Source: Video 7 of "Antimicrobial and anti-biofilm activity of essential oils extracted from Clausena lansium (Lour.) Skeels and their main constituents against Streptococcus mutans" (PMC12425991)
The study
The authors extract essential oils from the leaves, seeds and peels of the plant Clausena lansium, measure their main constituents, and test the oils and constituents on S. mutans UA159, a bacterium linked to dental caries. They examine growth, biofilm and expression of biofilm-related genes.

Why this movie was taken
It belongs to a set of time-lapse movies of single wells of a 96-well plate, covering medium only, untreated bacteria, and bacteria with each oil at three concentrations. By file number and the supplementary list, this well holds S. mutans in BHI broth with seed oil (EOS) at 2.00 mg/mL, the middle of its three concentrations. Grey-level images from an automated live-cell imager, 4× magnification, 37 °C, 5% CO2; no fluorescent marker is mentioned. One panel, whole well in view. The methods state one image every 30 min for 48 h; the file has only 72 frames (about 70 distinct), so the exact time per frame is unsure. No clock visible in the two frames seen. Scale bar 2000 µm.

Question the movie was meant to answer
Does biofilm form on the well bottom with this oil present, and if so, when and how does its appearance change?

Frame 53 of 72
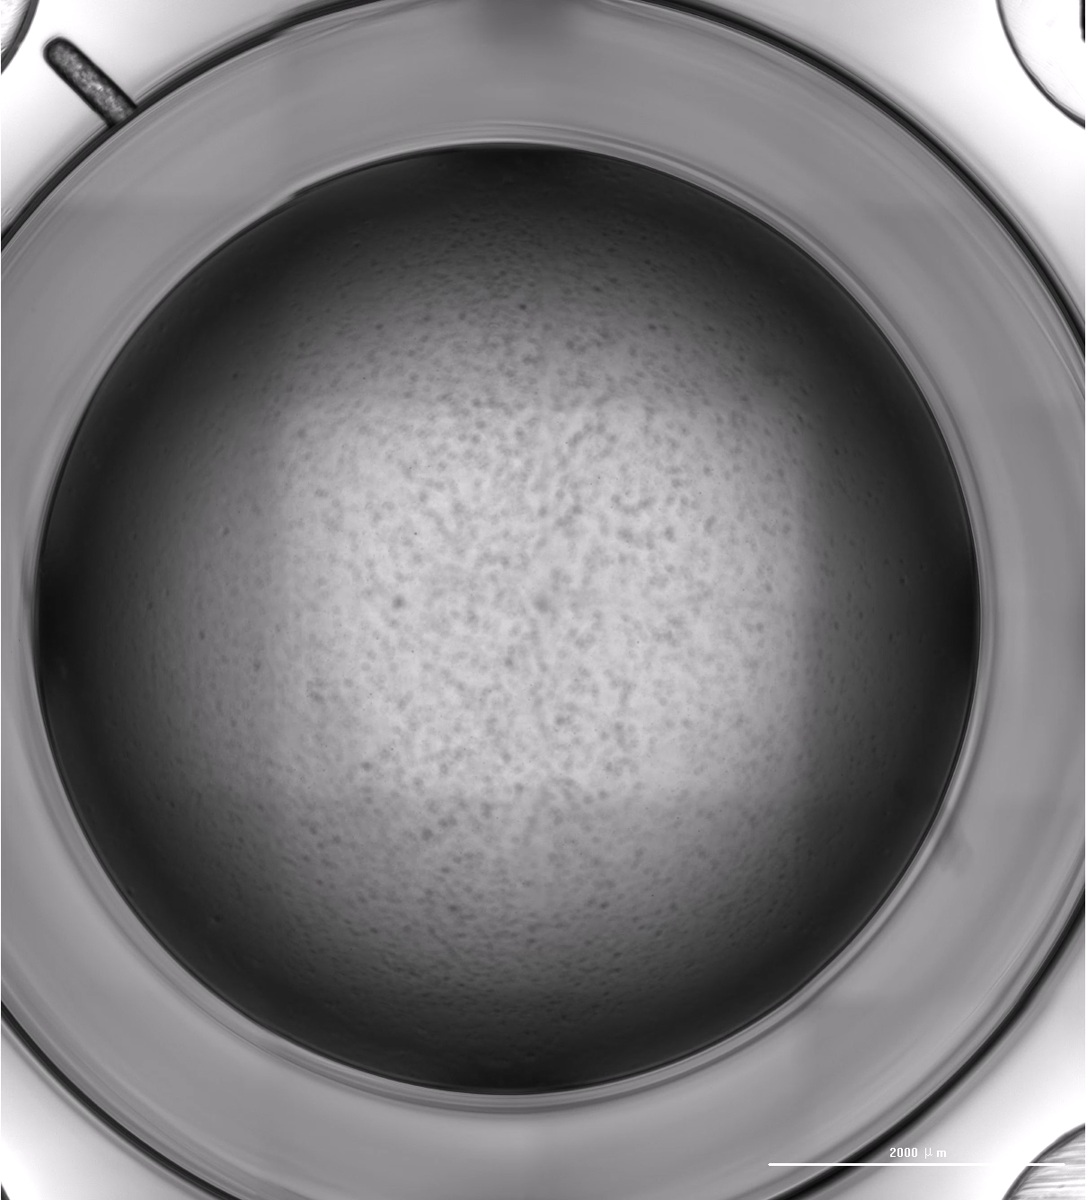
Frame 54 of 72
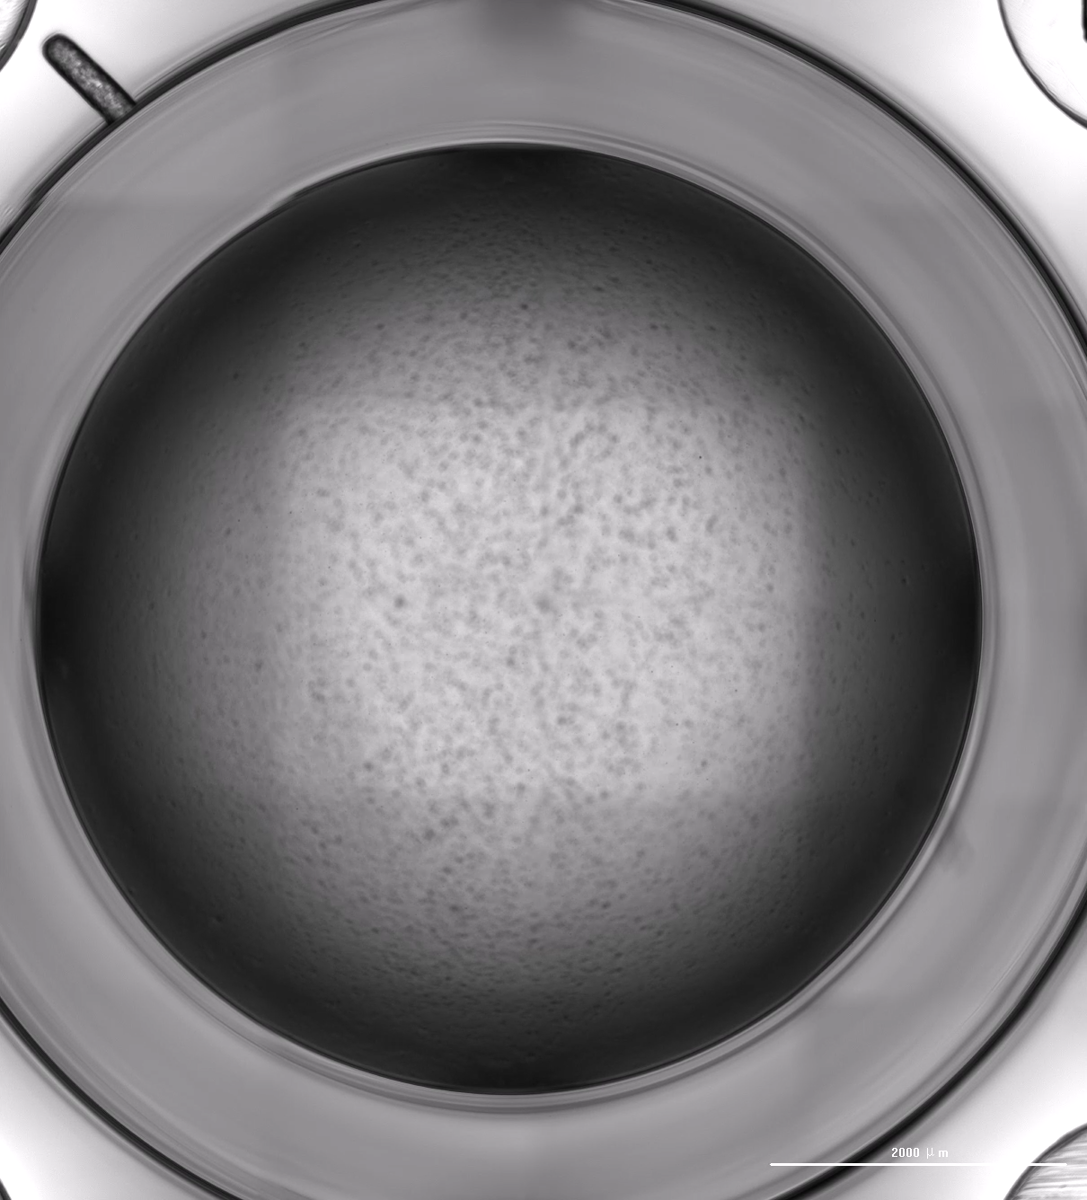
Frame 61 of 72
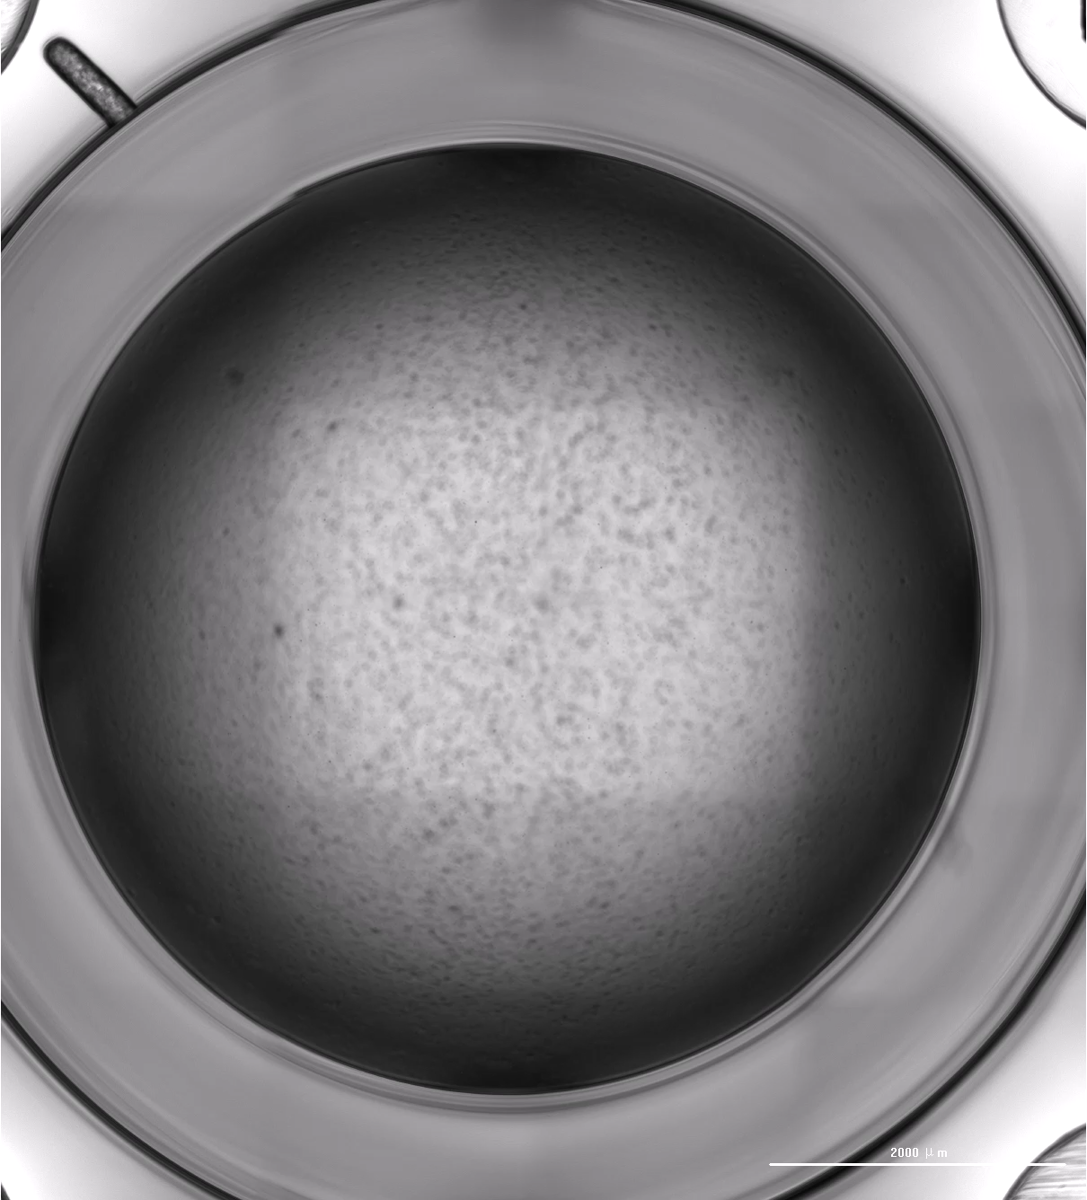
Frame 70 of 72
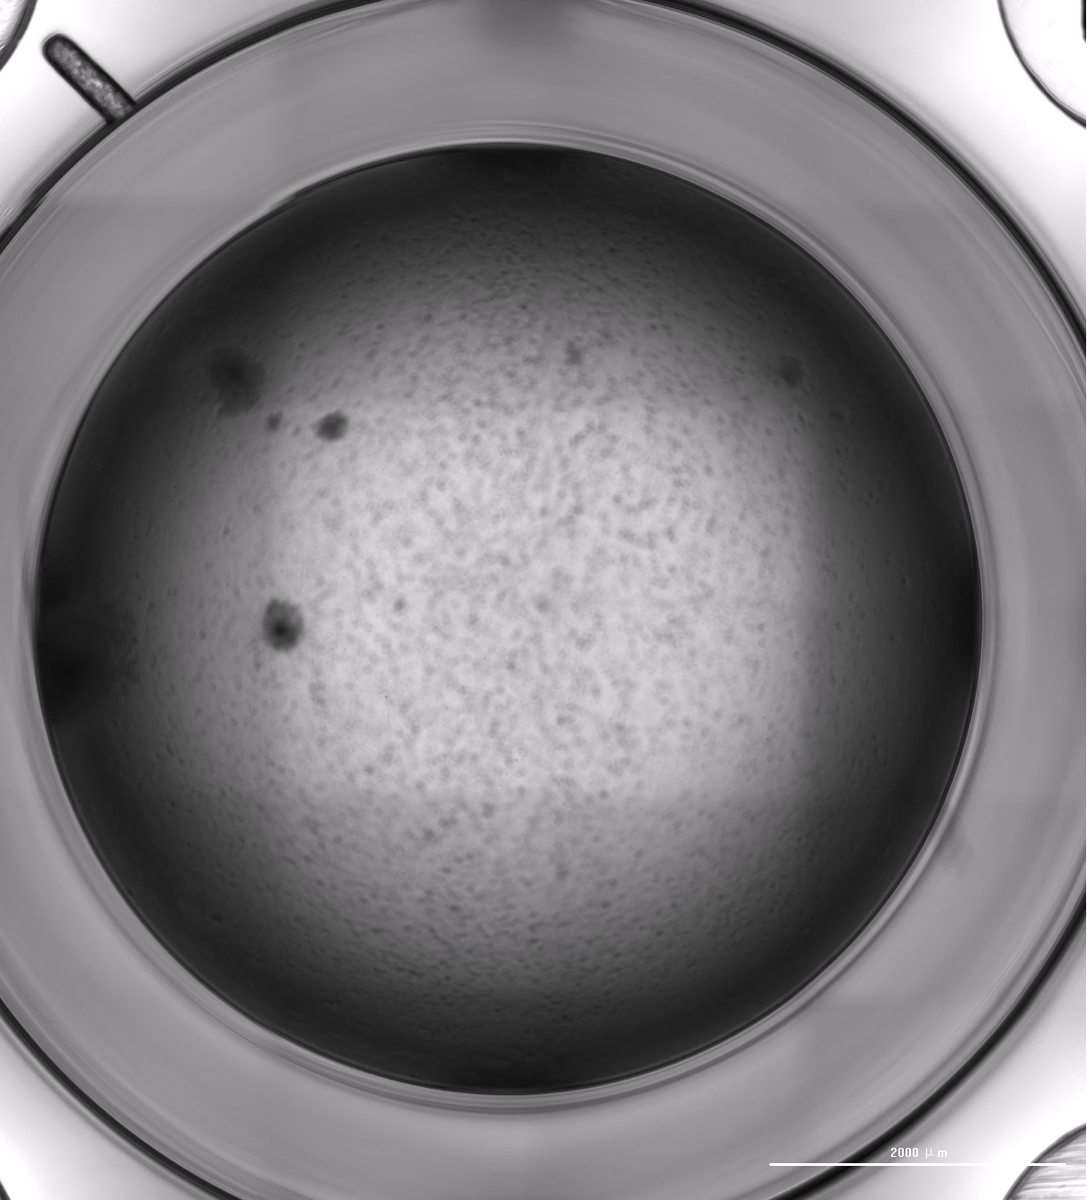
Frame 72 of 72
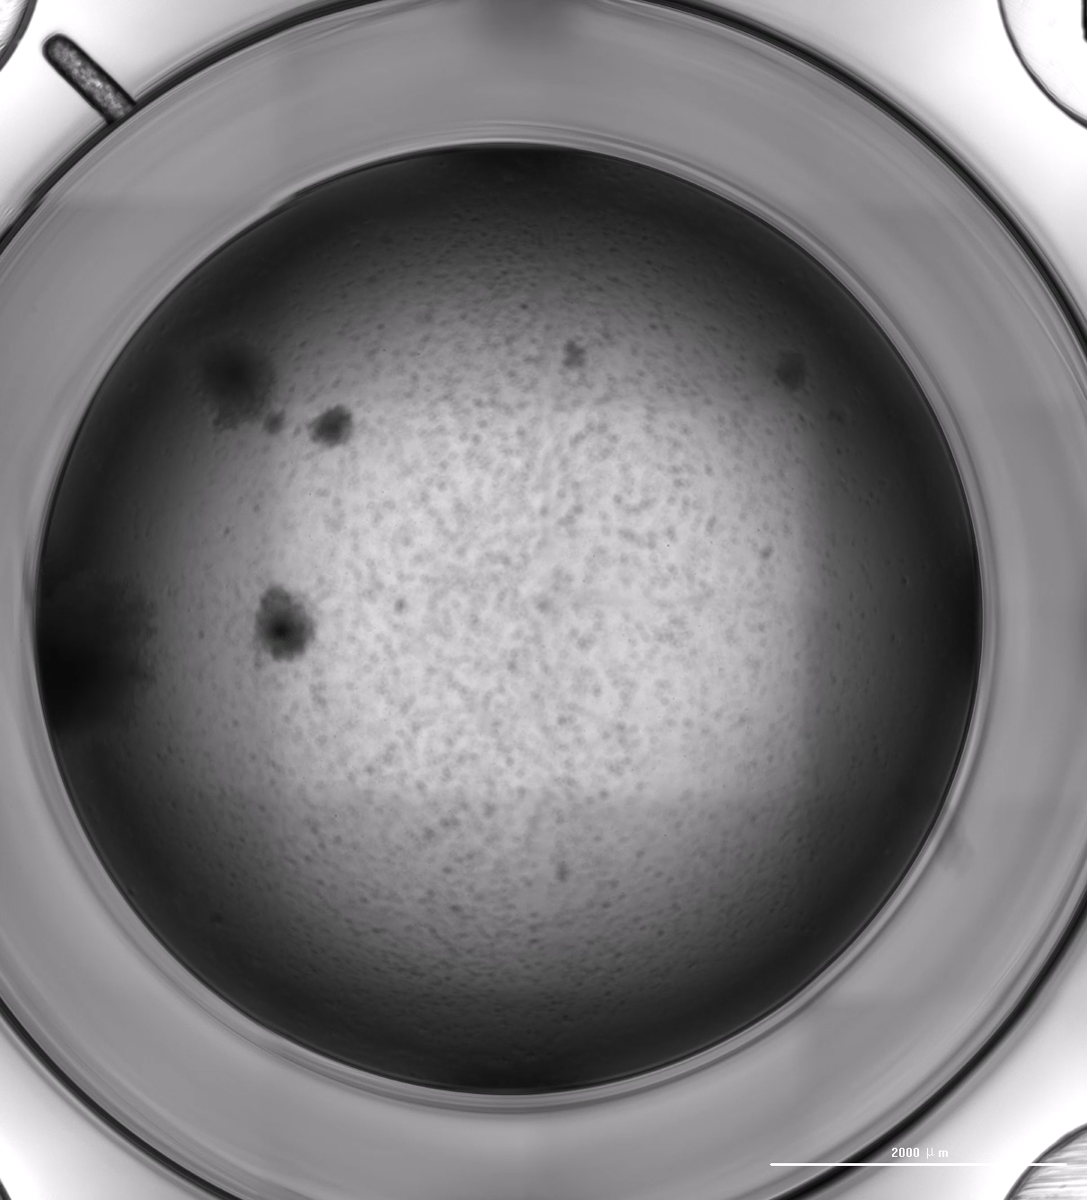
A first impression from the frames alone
Escape foci expand faster than published S. mutans doubling readily explains, so their identity is open. Seen: the isolated focus left of centre grows around a fixed core from about 80 µm (frame 61) to about 320 µm (frame 70) and 450 µm (frame 72), adding close to a fifth to its diameter per frame, and its core becomes more opaque. Inference: area doubles in about two frames, or about 1-1.4 h at 30-40 min per frame. If the focus also thickens, as the darkening core suggests, biomass doubles faster; isotropic growth would give a volume doubling of roughly 1.3 frames (about 40-50 min). The notes cite 1.6-1.8 h for this strain in BHI. Turbidity in the untreated well doubled in little more than one frame, so S. mutans remains possible. Alternatives are a fast oil-tolerant contaminant, loosely packed matrix or hyphae that inflate the area, or a frame interval longer than assumed. Proportional rather than constant-speed widening means cells throughout the focus are probably still dividing, not only those at the edge.

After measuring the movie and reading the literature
Late bacterial clumps grow at ordinary speed
Dark clumps that appear late in an oil-treated well grow about as fast as clumps in another treated well and more slowly than the untreated bacteria in the same experiment, so their speed alone gives no reason to suspect another organism, although nobody has tested what they are.

Identity comes first because it cannot be tested here: no focus was stained, plated or sequenced. What can be tested is whether the foci grow too fast for S. mutans.

The foci are real. In the well with seed oil at its MIC, the isolated focus widens from 89 µm at frame 61 to 427 µm at frame 72 and its centre darkens from OD 0.21 to 0.86, with drift below a pixel. The first reader's sizes hold within about 12%.

Volume guessed from area is risky, so I summed OD in a fixed circle. Three of three foci double in 1.65-1.97 frames. Across 81 fits with varied settings, only 2, both for the isolated focus, reached the proposed 1.3 frames.

The decisive comparison needs no clock. Untreated turbidity in the same experiment doubles in a median of about one frame; it beats 1.65 frames in 20 of 24 fits in two windows and 24 of 24 in a third. The foci are slower. This rests on one untreated well, patchy at frames 6-8.

Published rates point the other way. By eye, Figure 2's timed panels match movie frames at 41-42 min per distinct frame, making focus doubling 69-82 min. All three published values I opened are slower: 93 min, 1.6 h, 1.81 h. But untreated bacteria would then double in about 40 min, so this imaging either exaggerates rate or records truly fast growth. Either way the excess is not special to the foci.

Foci recur in three of three other opened sub-MBC movies, with median doublings of 1.93 (seed oil), about 3.0 and 2.55 frames (peel oil), and come earlier or in larger numbers at lower dose. The MBC well and blank show no visible foci, though one 82-pixel patch in the MBC well just crosses threshold. A contaminant would have to follow dose in the same way; that is unlikely, not excluded.

Widening is proportional over the whole run in three of three foci, but in the isolated one the last frames fit constant speed equally well. This does not show where cells divide. Recruitment or loose packing may contribute.

The paper pictures these foci and reports a dose-dependent delay without rates or identity. The nearest opened study shows a minority of S. mutans settlers building microcolonies, under sucrose flow without oil. What remains new is only the rates. I put ordinary S. mutans regrowth at about 85%; the cause of the delay is untested.

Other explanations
Fast oil-tolerant contaminant (about 7%): not needed for the rate; the dose-ordered foci in 3 of 3 sub-MBC movies with clean blank and MBC count against it. Not excluded without an identity test.
Loose packing, chains or recruitment of neighbours inflating size (about 30%, as a contribution, compatible with the best explanation): ragged lobed edges; recruitment known in S. mutans. Against a large effect: integrated OD, less sensitive to packing, also rises.
Longer frame interval: the figure match supports about 41 min and does not bring the foci to published rates (93 min would need about 47-56 min per frame). At the stated 30 min, doubling would be 50-59 min, but then 72 frames span only about 35 h although the 48 h panel matches the end.
Optical artefact, drift or focus change (under 2%): sub-pixel drift, multiple foci, negatives without visible foci.

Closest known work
Nearest, PMC7070081 (opened, passages): S. mutans under sucrose flow; 60% of settlers static, a minority expands into microcolonies, volume power-law exponent about 2.6, amalgamating neighbours. Same: sparse active colonisers among static ones. Differs: sucrose, flow, no oil, confocal, far smaller. What is left as new: only the rates of such foci under these oils.
PMC12425991 (source, opened): same foci pictured; no kinetics.
PMC4399832 (opened, passages): UA159 in BHI 93±3 min. PMC6141683 (opened, passages): 1.6 h. PMC8264796 (opened, passages): 1.81 h. All without oil, in culture rather than surface foci.
PMC9942419, PMC7827172 (seen in search, not opened): oils against S. mutans; focus kinetics not checked.

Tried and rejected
Volume extrapolated from contour area: replaced by integrated OD. Contour-bounded OD: replaced by fixed aperture, since the threshold inflates early growth. Duplicates as lost time: the step across frame 67 is ordinary. Discounted: (520,620-622) in Video 8 as near-static (5.3-7.6 frames) and (273,422) in Video 7 as a merge (0.99). Embedded timestamps: only PNG frames available. Literature searches for oil-delayed regrowth or faster UA159 rates gave no closer match.

